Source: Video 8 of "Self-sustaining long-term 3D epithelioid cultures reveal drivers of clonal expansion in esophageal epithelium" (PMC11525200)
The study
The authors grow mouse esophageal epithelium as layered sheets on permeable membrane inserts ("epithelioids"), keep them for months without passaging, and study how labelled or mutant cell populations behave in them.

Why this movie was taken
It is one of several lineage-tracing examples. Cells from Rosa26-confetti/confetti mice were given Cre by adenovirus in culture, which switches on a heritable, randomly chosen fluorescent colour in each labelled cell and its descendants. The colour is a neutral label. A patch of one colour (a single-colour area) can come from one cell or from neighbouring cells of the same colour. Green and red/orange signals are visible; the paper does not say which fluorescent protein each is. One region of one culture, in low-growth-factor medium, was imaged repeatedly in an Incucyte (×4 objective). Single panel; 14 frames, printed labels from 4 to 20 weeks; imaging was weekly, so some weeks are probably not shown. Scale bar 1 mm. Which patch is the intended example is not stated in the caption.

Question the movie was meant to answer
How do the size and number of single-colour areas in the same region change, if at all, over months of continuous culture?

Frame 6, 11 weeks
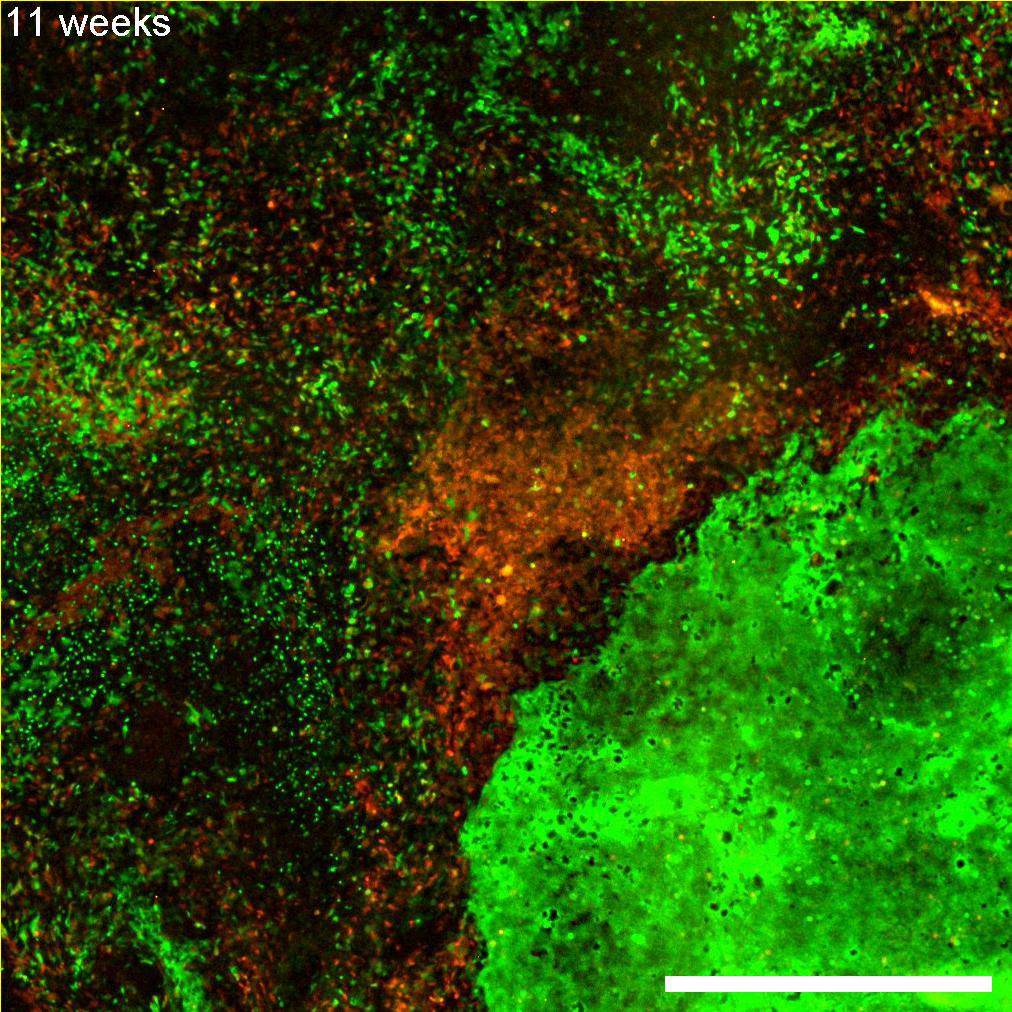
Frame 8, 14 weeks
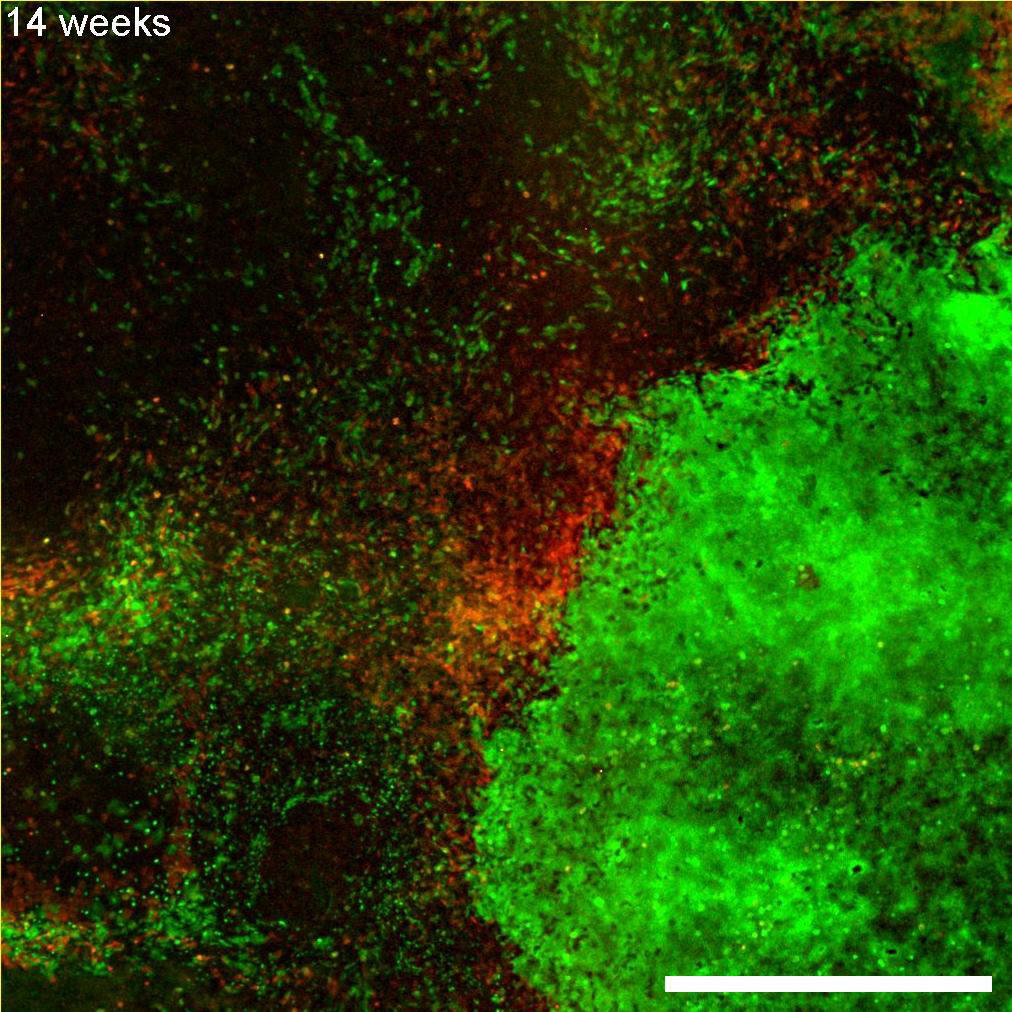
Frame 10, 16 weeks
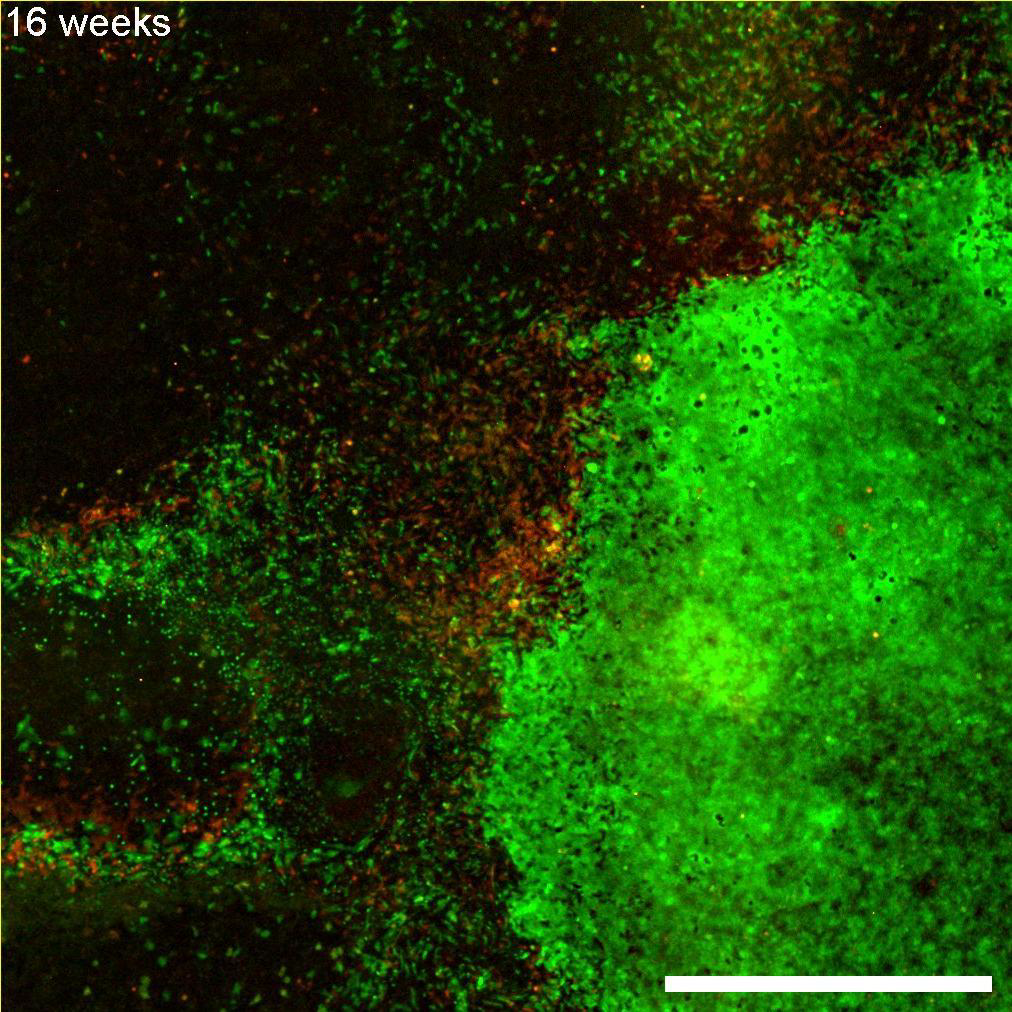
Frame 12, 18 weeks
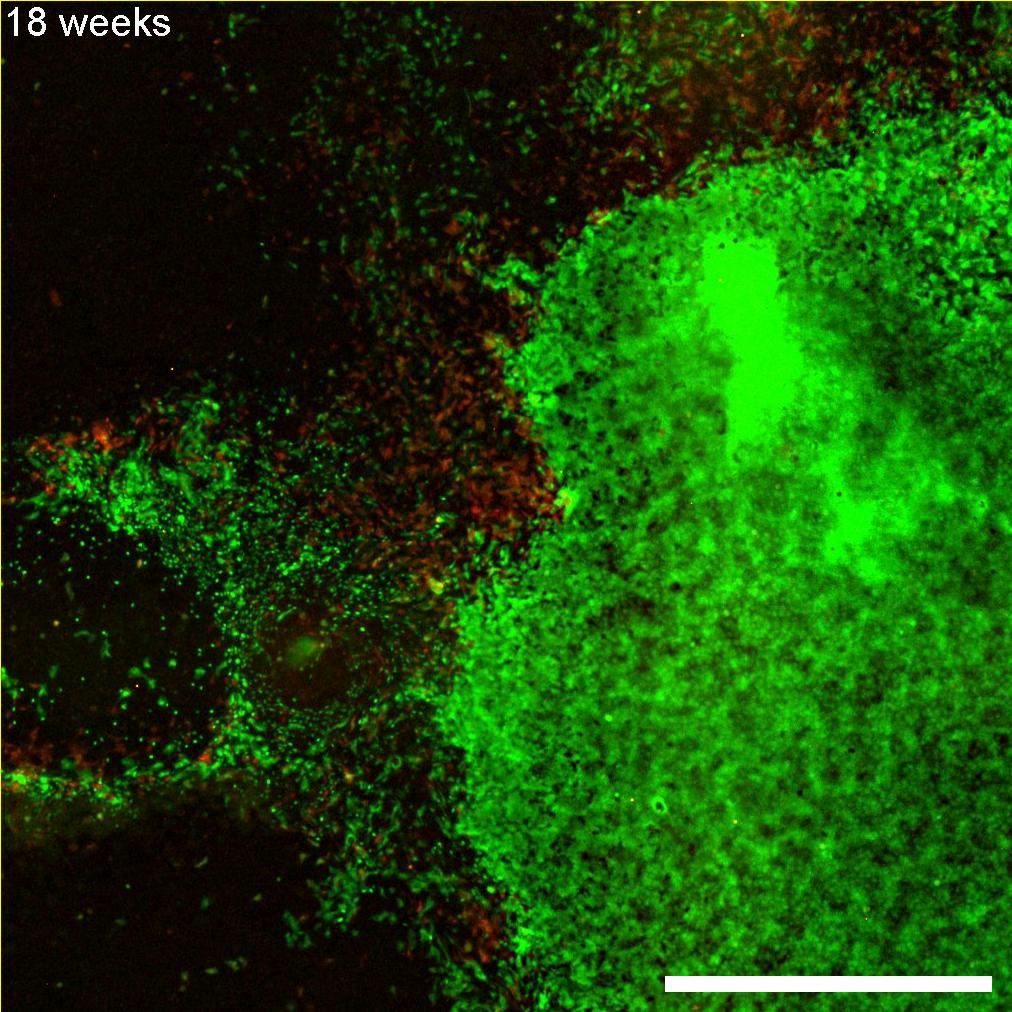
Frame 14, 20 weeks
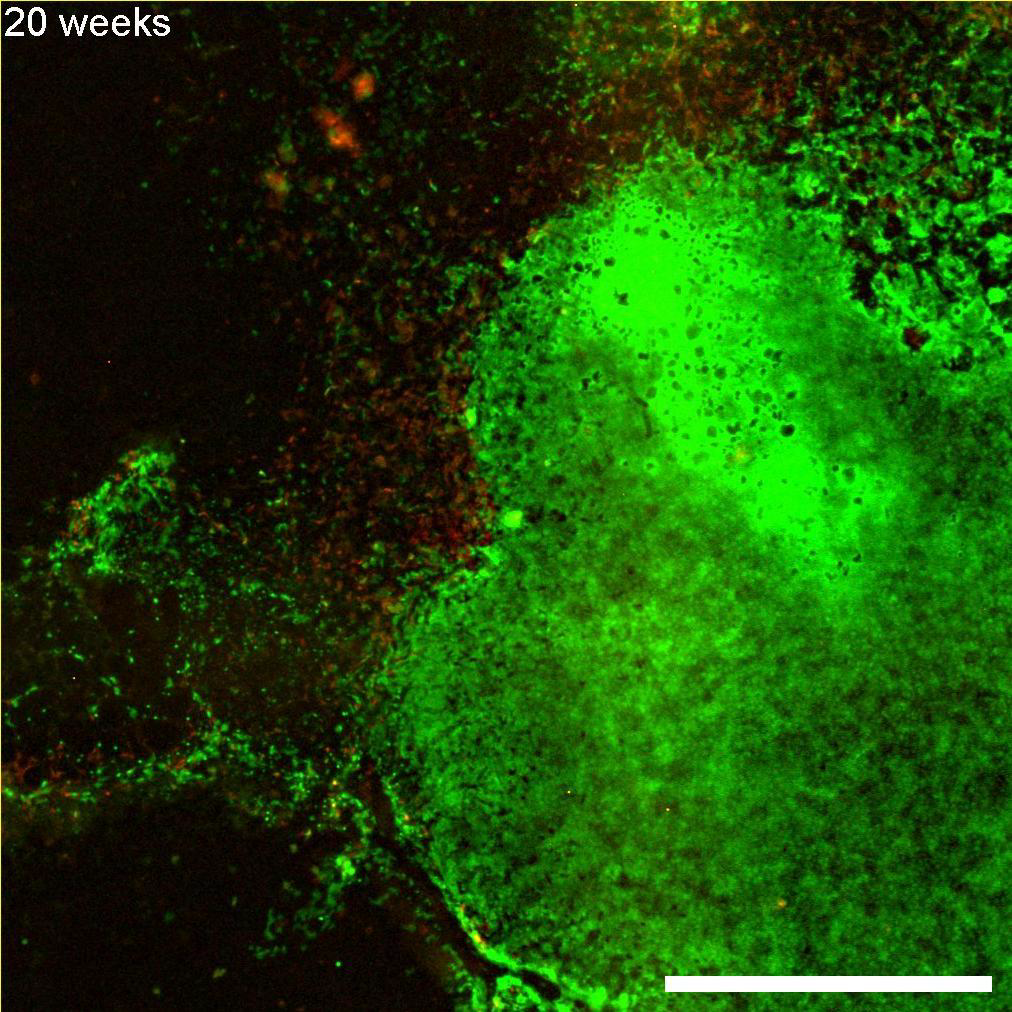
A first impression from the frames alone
Labelled cells become confined to thin seams outlining large dark compartments, like walls in a foam. From 15 weeks the remaining labelled cells on the left lie mainly in two roughly horizontal bands joined by an upright strand, bordering large dark areas with fairly smooth edges. By 20 weeks little but the seams remains. This geometry would arise if several unlabelled domains were expanding and squeezing labelled lineages between them, so the visible domain may be just one of several winners. It could also reflect folds or detached, empty areas.

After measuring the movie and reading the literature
Coloured cells linger as seams between dark patches
In one months-old sheet of mouse esophagus cells, coloured cells outside the big green patch disappear from large areas and remain mainly as narrow bands between them; what fills the dark areas, and whether they push the bands together, cannot be told from this movie.

The tests that would decide the cause cannot be run: these files have no nuclear stain, cyan channel, depth or sequence. My indirect test, whether labelled specks inside dark areas move together as if held in a sheet, passed in only 5 of 15 dark-region intervals, 1 of 6 in the main movie, and 3 of 6 green-domain controls. It is therefore inconclusive.

The pattern itself is real. Outside the green domain, labelled cells thin out from 13-14 weeks and remain mainly as two bands joined by a strand. Dark areas rise from 32% to 51% of the region between 15 and 20 weeks. In 6 of 6 frames the largest dark region (1.1-1.5 mm2) far exceeds what shuffling the same pixels gives (at most 0.12 mm2), and the rise from 11 to 20 weeks holds at 9 of 9 threshold pairs. The lower band thins from 253 to about 140 um by 17-18 weeks, then stays; the upper band does not narrow steadily. A mixed zone beside the green domain also persists.

Videos 6, 7 and 9 show similar strips by eye, and their dark regions exceed shuffled nulls in 17 of 17 frames. Two of these are the same culture, so at most one is independent.

The best guess is that the dark areas are ordinary epithelium invisible in the two channels, and that the seams are remnants of lineages being lost. The paper's confluence and stable cell density support this, but in other cultures. Labelled cells with cell-like shapes lie in the left compartment. Empty or detached patches remain possible; cracks appear at 19-20 weeks.

Squeezing is not shown. Labelled density in the seams falls slightly, 0.34 to 0.30, where packing would raise it. A dark area in Video 9 bulges into an orange patch, with two clear fits at scale 1.04-1.06; the matching area in Video 7 fits 1.00 twice, and the one clear fit in the main movie is 0.96. Nothing tests whether a dark compartment is one clone, and merging makes that doubtful.

The paper shows this field in Extended Data Fig. 4d, row 2, and reports that most patches shrink while few enlarge, read as neutral drift. It does not describe the seams. What is left as new is a small descriptive point about where residual label lies; staining nuclei and imaging cyan would settle the rest.

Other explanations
(1) Dark domains expand and squeeze labelled cells (first reader): expansion of at least some about 0.3; each dark compartment one clone about 0.1. For: in Video 9 a dark area's edge bows into the orange patch over 14-20 wk and the 2 clear intervals there fit scale 1.04 and 1.06. Against: the 2 clear intervals in the Video 7 left dark area, which continues the main movie's lower-left one, fit scale 1.00 (finer but unstable fits gave area ratios of 1.01-1.06); the 1 clear main-movie interval fits 0.96, contraction; seam labelled density falls or stays (0.34 to 0.30), so no packing; control scale also varied 0.94-1.00. (2) Empty or detached membrane: about 0.15-0.2; not excluded by any stain here. (3) Seams are folds or ridges, or the reporter is silenced in the dark areas: about 0.15 together. Resolved cell-sized label fills the seams and the green domain stays bright, but silencing in other lineages and folds are not excluded. (4) Stitching or defocus: about 0.05 for the seams; real for haze.

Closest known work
Nearest opened: PMC11525200 itself, same experiment: few patches persist and enlarge while most shrink, read as neutral drift. Left as new: only the description that residual label lies in strips between large dark areas, and that dark area rises. PMC9925379 (opened by keyword): Notch1-mutant clones in mouse esophagus expand as neighbouring wild-type cells stratify at the edge; shares edge loss, differs in being mutant and in vivo. PMC9794873 (opened by keyword): merging and fragmentation make patch identity ambiguous; argues against calling a dark area one clone. Abstract only: PMC5654977 (spatial competition of clones in human epidermis), PMC6049397 (neutral drift lowers stripe number in mosaic cornea), PMC9439239 (single-colour Confetti areas grow in oral epithelium). Searches 22, 23, 31, 32, 33, 36 (7 of at most 10 used or fewer) gave no paper on labelled seams outlining dark domains; that is a limited search.

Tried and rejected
Registration by phase correlation failed. Speck matching, three versions: a check gave matches at least 1.5 times the null in 6 of 13 dark intervals (0 of 3 in the main movie); a check in 4 of 20 against both nulls (0 of 8 in the main movie) and in 1-2 of 8 controls; a check in 5 of 15 (1 of 6 in the main movie) and 3 of 6 controls. The earlier claim that one interval had 46 matches against 18-19 was the best of 20 and is withdrawn as general support. All 10 well-matched fits in checks had area ratio above 1, but this is post hoc and a check did not reproduce it in Video 7. Video 9 compartment area leaked in two frames and is not used. Domain area at 19 wk mis-segmented. 'Nearly stationary edge' was by eye and is no longer claimed as measured. Bands lying at the sites of earlier dense label (11-13 wk) was not tested, since frames are unregistered, and is dropped. One script failed on import.

